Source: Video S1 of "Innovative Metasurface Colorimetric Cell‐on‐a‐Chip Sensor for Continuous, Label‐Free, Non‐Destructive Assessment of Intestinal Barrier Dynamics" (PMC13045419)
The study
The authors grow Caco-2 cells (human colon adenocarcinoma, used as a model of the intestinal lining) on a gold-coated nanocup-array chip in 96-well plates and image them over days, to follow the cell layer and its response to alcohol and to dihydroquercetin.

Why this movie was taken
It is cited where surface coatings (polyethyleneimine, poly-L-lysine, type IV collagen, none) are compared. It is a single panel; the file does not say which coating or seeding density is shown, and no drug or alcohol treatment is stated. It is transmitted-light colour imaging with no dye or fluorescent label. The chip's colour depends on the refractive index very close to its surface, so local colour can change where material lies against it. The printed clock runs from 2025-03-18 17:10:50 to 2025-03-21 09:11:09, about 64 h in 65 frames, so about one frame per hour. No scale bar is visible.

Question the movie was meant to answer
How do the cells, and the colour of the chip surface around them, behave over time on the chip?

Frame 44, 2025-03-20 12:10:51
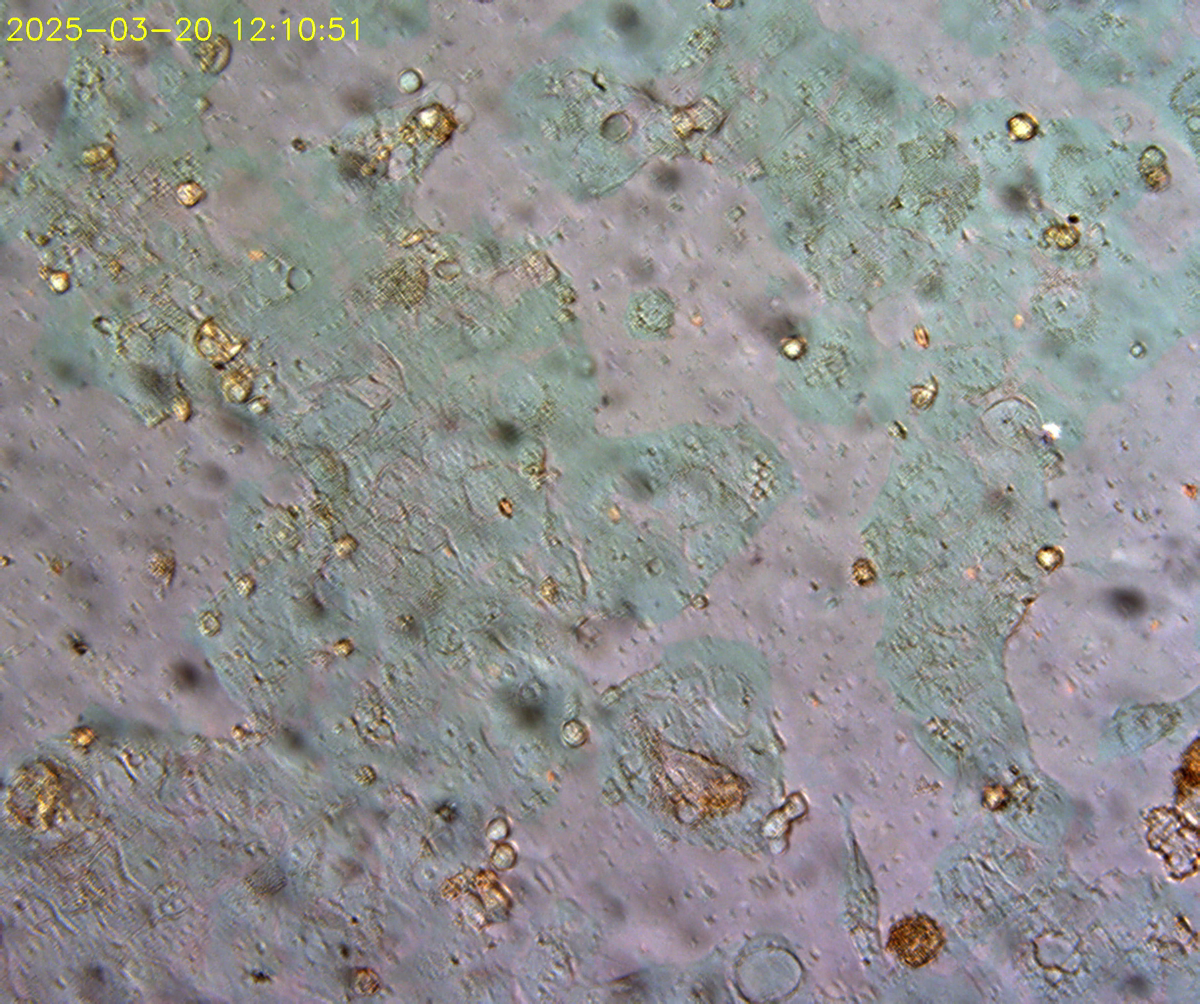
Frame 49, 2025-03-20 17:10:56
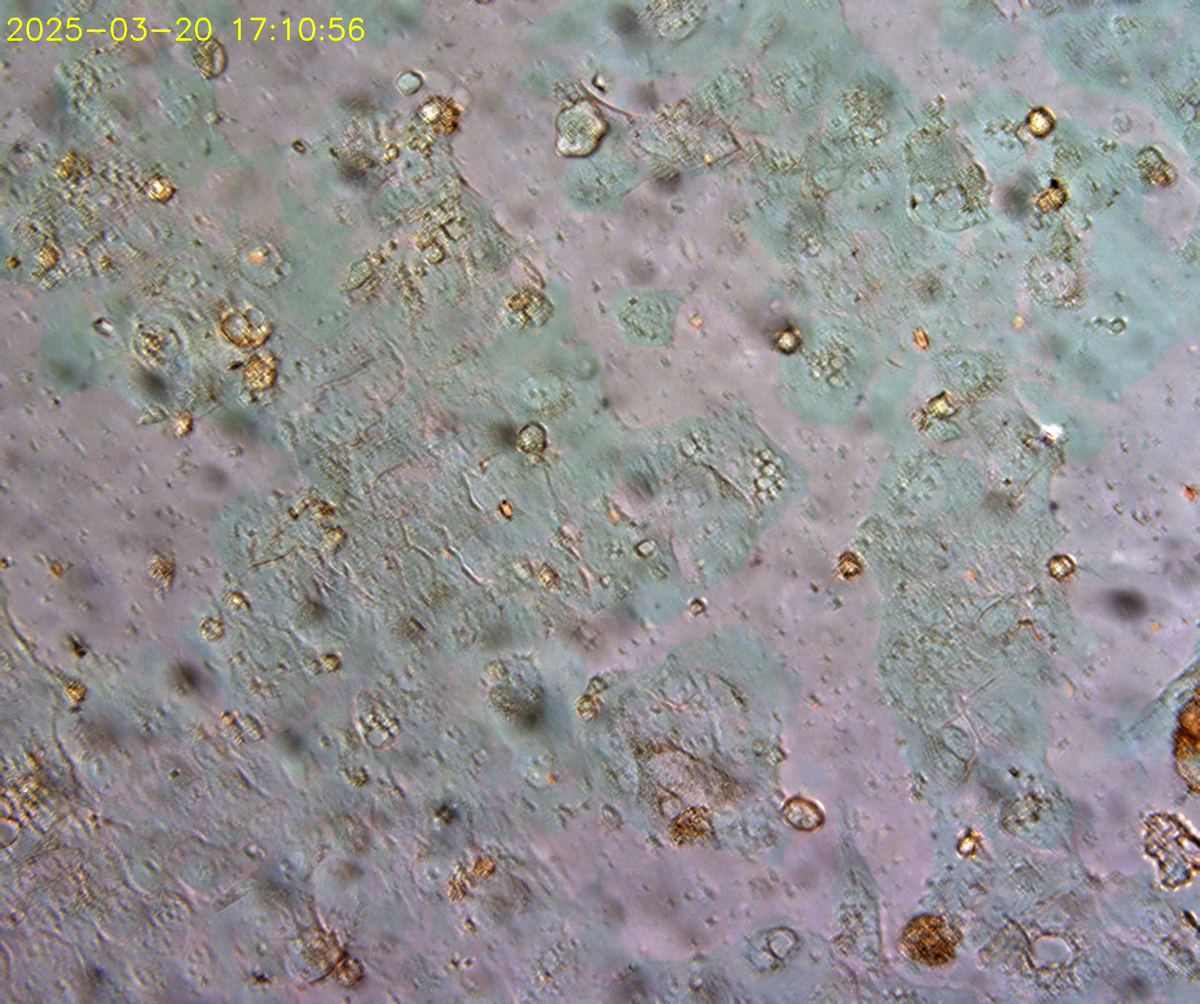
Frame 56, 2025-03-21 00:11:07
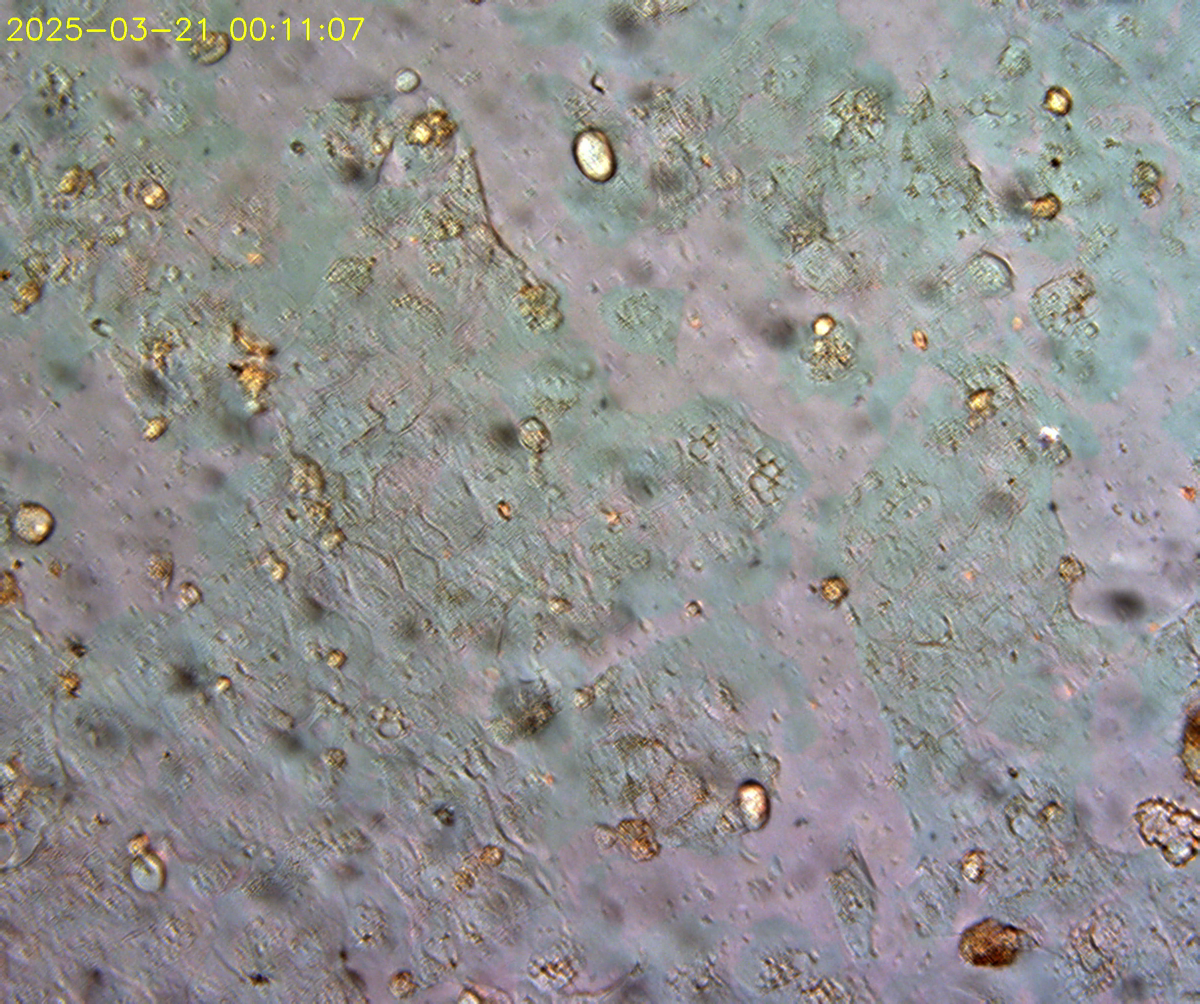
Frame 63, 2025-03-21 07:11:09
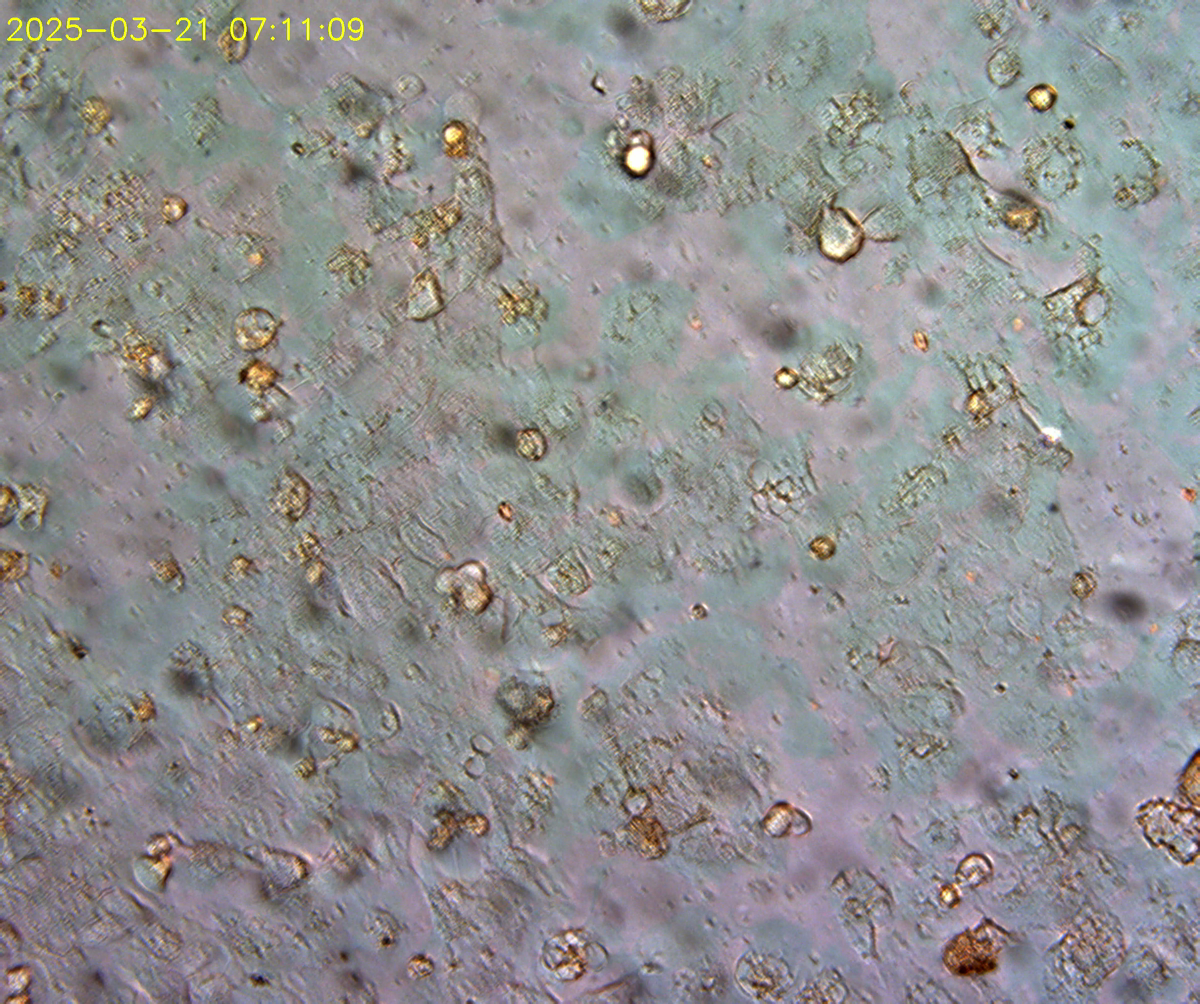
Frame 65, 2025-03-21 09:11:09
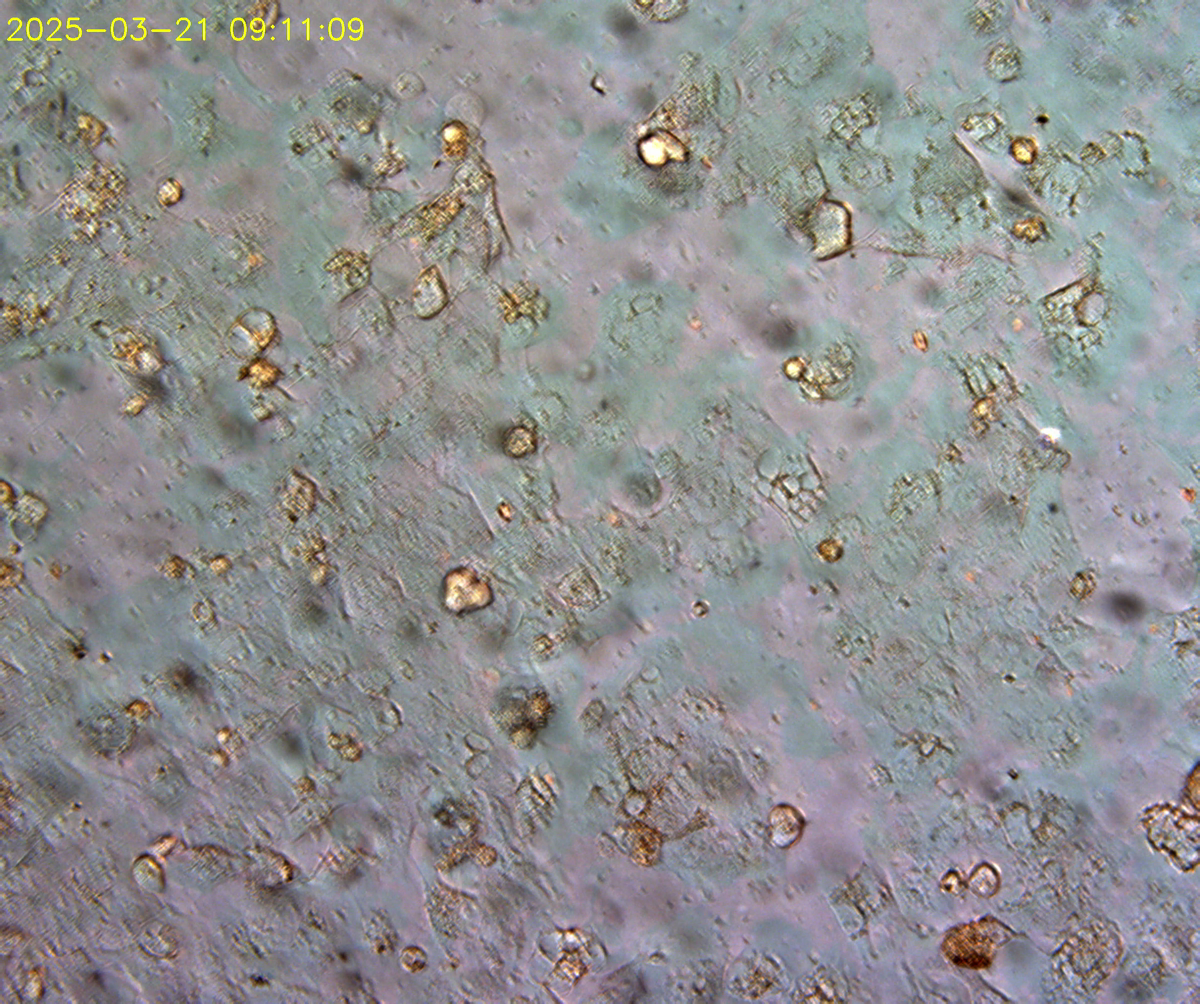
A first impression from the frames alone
A flat, attached cell turns into a foam of large clear compartments over about a day without losing its footprint. Seen: small clear compartments cluster in the tip cell from about frame 41, are clearly larger by frame 49, and at the end form polygonal, tightly packed clear spaces. The broad colour-shifted footprint persists throughout. Known: Caco-2 can form intracellular lumens from misplaced apical membrane, and stressed cells can form endolysosomal or macropinocytic vacuoles. Inference: long survival with intact adhesion argues against simple necrotic swelling. Either trapped apical lumens or a slow methuosis-like vacuolation would fit. A fluid blister between the cell and the chip is a third option, and the chip could test it because it senses near-surface refractive index.

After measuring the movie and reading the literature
Gut cells slowly grow clusters of clear bubbles
In a culture of human intestinal cells with no stated drug, four of six cell areas followed slowly developed clusters of clear bubble-like compartments, two of which later shrank again, most likely ordinary vacuole swelling whose cause the movie cannot show.

What cannot be tested comes first. This is one unlabelled movie with no control movie, stated coating or scale bar. It cannot show what the clear compartments contain, which membrane encloses them, or why they form. The reader's suggestion that chip colour could reveal fluid beneath the cell was tried. Compartments lack the green of smooth lamella, but so do bright spots in ordinary cell bodies, so the test does not discriminate.

What is seen is clear. In the tip cell, beads appear at frames 38-40, become a packed cluster by 41-44, enlarge through 47-57 and form a polygonal foam by 62-65. Growth in place makes debris or small overlying cells unlikely. The central compartment measures about 11-12 px at 41-46 and 16-21 px at 47-57, in 10 of 18 frames with an acceptable outline. Eight fits failed, and two other size measures were uninformative, so the numbers only support what the hourly images show.

Two parts of the original claim fall. The footprint is not kept throughout: from frame 59 the lamella is remodelled, the cluster moves and a bare gap opens, while an incoming neighbour prevents a clean measurement. Nor is this cell unique or the process always one-way. Of six places chosen because they looked foamy at frame 54, four show clear growth of several compartments, one mainly grows a single compartment and one stays granular. Of the four, the tip and one other keep their compartments to the end; the other two lose most of theirs over the last five to ten hours, although focus or overlying cells may contribute.

Ordinary slow vacuolation remains most likely. Delayed vacuoles in other mammalian cells grow for hours and can disappear when conditions are restored (PMC11599563), and vacuolation may arise spontaneously or be transient (PMC5342458). Misplaced apical compartments are the best rival: similar ones occur in calcium-depleted Caco-2 (PMC13547361), and shrinkage fits them equally. Lipid droplets are less likely but not excluded. Methuosis is not supported, because neither rupture nor death is seen.

The paper cites the movie for adhesion and does not mention these compartments. Its coating figures, raw fields and alcohol-control fields cannot resolve or count them. What remains new is modest: hourly, label-free timing in four selected cell areas. Lysosome, dextran, apical and neutral-lipid labels from about 36 h would decide.

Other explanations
1. Misplaced apical compartments or intracellular lumens, about 20%. For: similar structures are reported in calcium-depleted Caco-2, and in MDCK such compartments disappear when calcium returns (PMC13547361), so shrinkage in 2 of 4 clusters fits this as well as it fits vacuoles. Against: no apical marker, and many packed compartments fit generic vacuolation equally.
2. Lipid droplets, about 8%. For: refractile with dark walls. Against: flat polygonal packing, pale interiors in large ones, and loss within about 5-10 h in two clusters. Not excluded without a dye.
3. Fluid blisters between cell and chip, about 6%. Colour index (green minus red) inside compartments was -0.005 to +0.004, against 0.0245-0.029 in smooth lamella and -0.007 to +0.010 in bare patches. This looked supportive, but bright spots in ordinary cell bodies gave -0.003 to +0.008 against -0.0055 to +0.0035 in foam, so ranges overlap. Refraction also distorts colour. Neither supported nor excluded.
4. Overlying debris or separate small cells, about 3%. Against: compartments arise and enlarge in place over hourly frames.
5. Focus or display artefact, about 1% for the tip cell. Against: individual walls are followed across frames while bare texture does not change in step. For disappearance of the neighbour and A clusters, focus is a more serious possibility.

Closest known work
Nearest opened: PMC11599563 (passages): delayed vacuoles in 3T3, HeLa, HEK and chondrocytes, enlarging for hours, mostly LAMP-1 positive, and disappearing after isotonic medium returns. Same: slow growth and possible loss of vacuoles. Differs: imposed hypotonic or low-chloride medium, other cells, markers.
PMC6347595 (passages): CK2 inhibitor causes large macropinocytic vacuoles in colorectal lines, small to large. Differs: drug, faster, ends in collapse.
PMC13547361 (passages): vacuolar apical compartments in MDCK and similar ones in calcium-depleted Caco-2. Differs: imposed calcium loss, marker-identified.
PMC5342458 (passages): review; vacuolation may be spontaneous, transient or irreversible.
Abstract only: PMC4018392 (infected Caco-2, dilated rough ER; nothing here indicates infection) and PMC7690406 (plant extracts, Caco-2).
Left as new: only hourly label-free timing of growth in four Caco-2 cell areas, and later shrinkage in two, on this chip with no stated drug. Eight searches of open papers found no exact match, which is weak evidence.

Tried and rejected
Automatic radius detector: 10-13 px medians at all times and equally large hits on bare chip and ordinary cells; both controls failed. Whole-cluster watershed: flat medians (median areas about 200-470 px, no trend), because lamella and background were included. Central-compartment watershed: 8 of 18 fits rejected by eye; the neighbour fit at 56 (8.2 px) also failed, and 58 gave 16.0. Blister colour test: appeared positive, then removed by the ordinary-cell control. Fixed-position lamella trace: confounded by the moving edge. The earlier statement that about five other cells were foamy was narrowed after following each place in time: three others clear, one mainly a single compartment, one granular. Matching the movie to a coating in Fig. S5 failed.

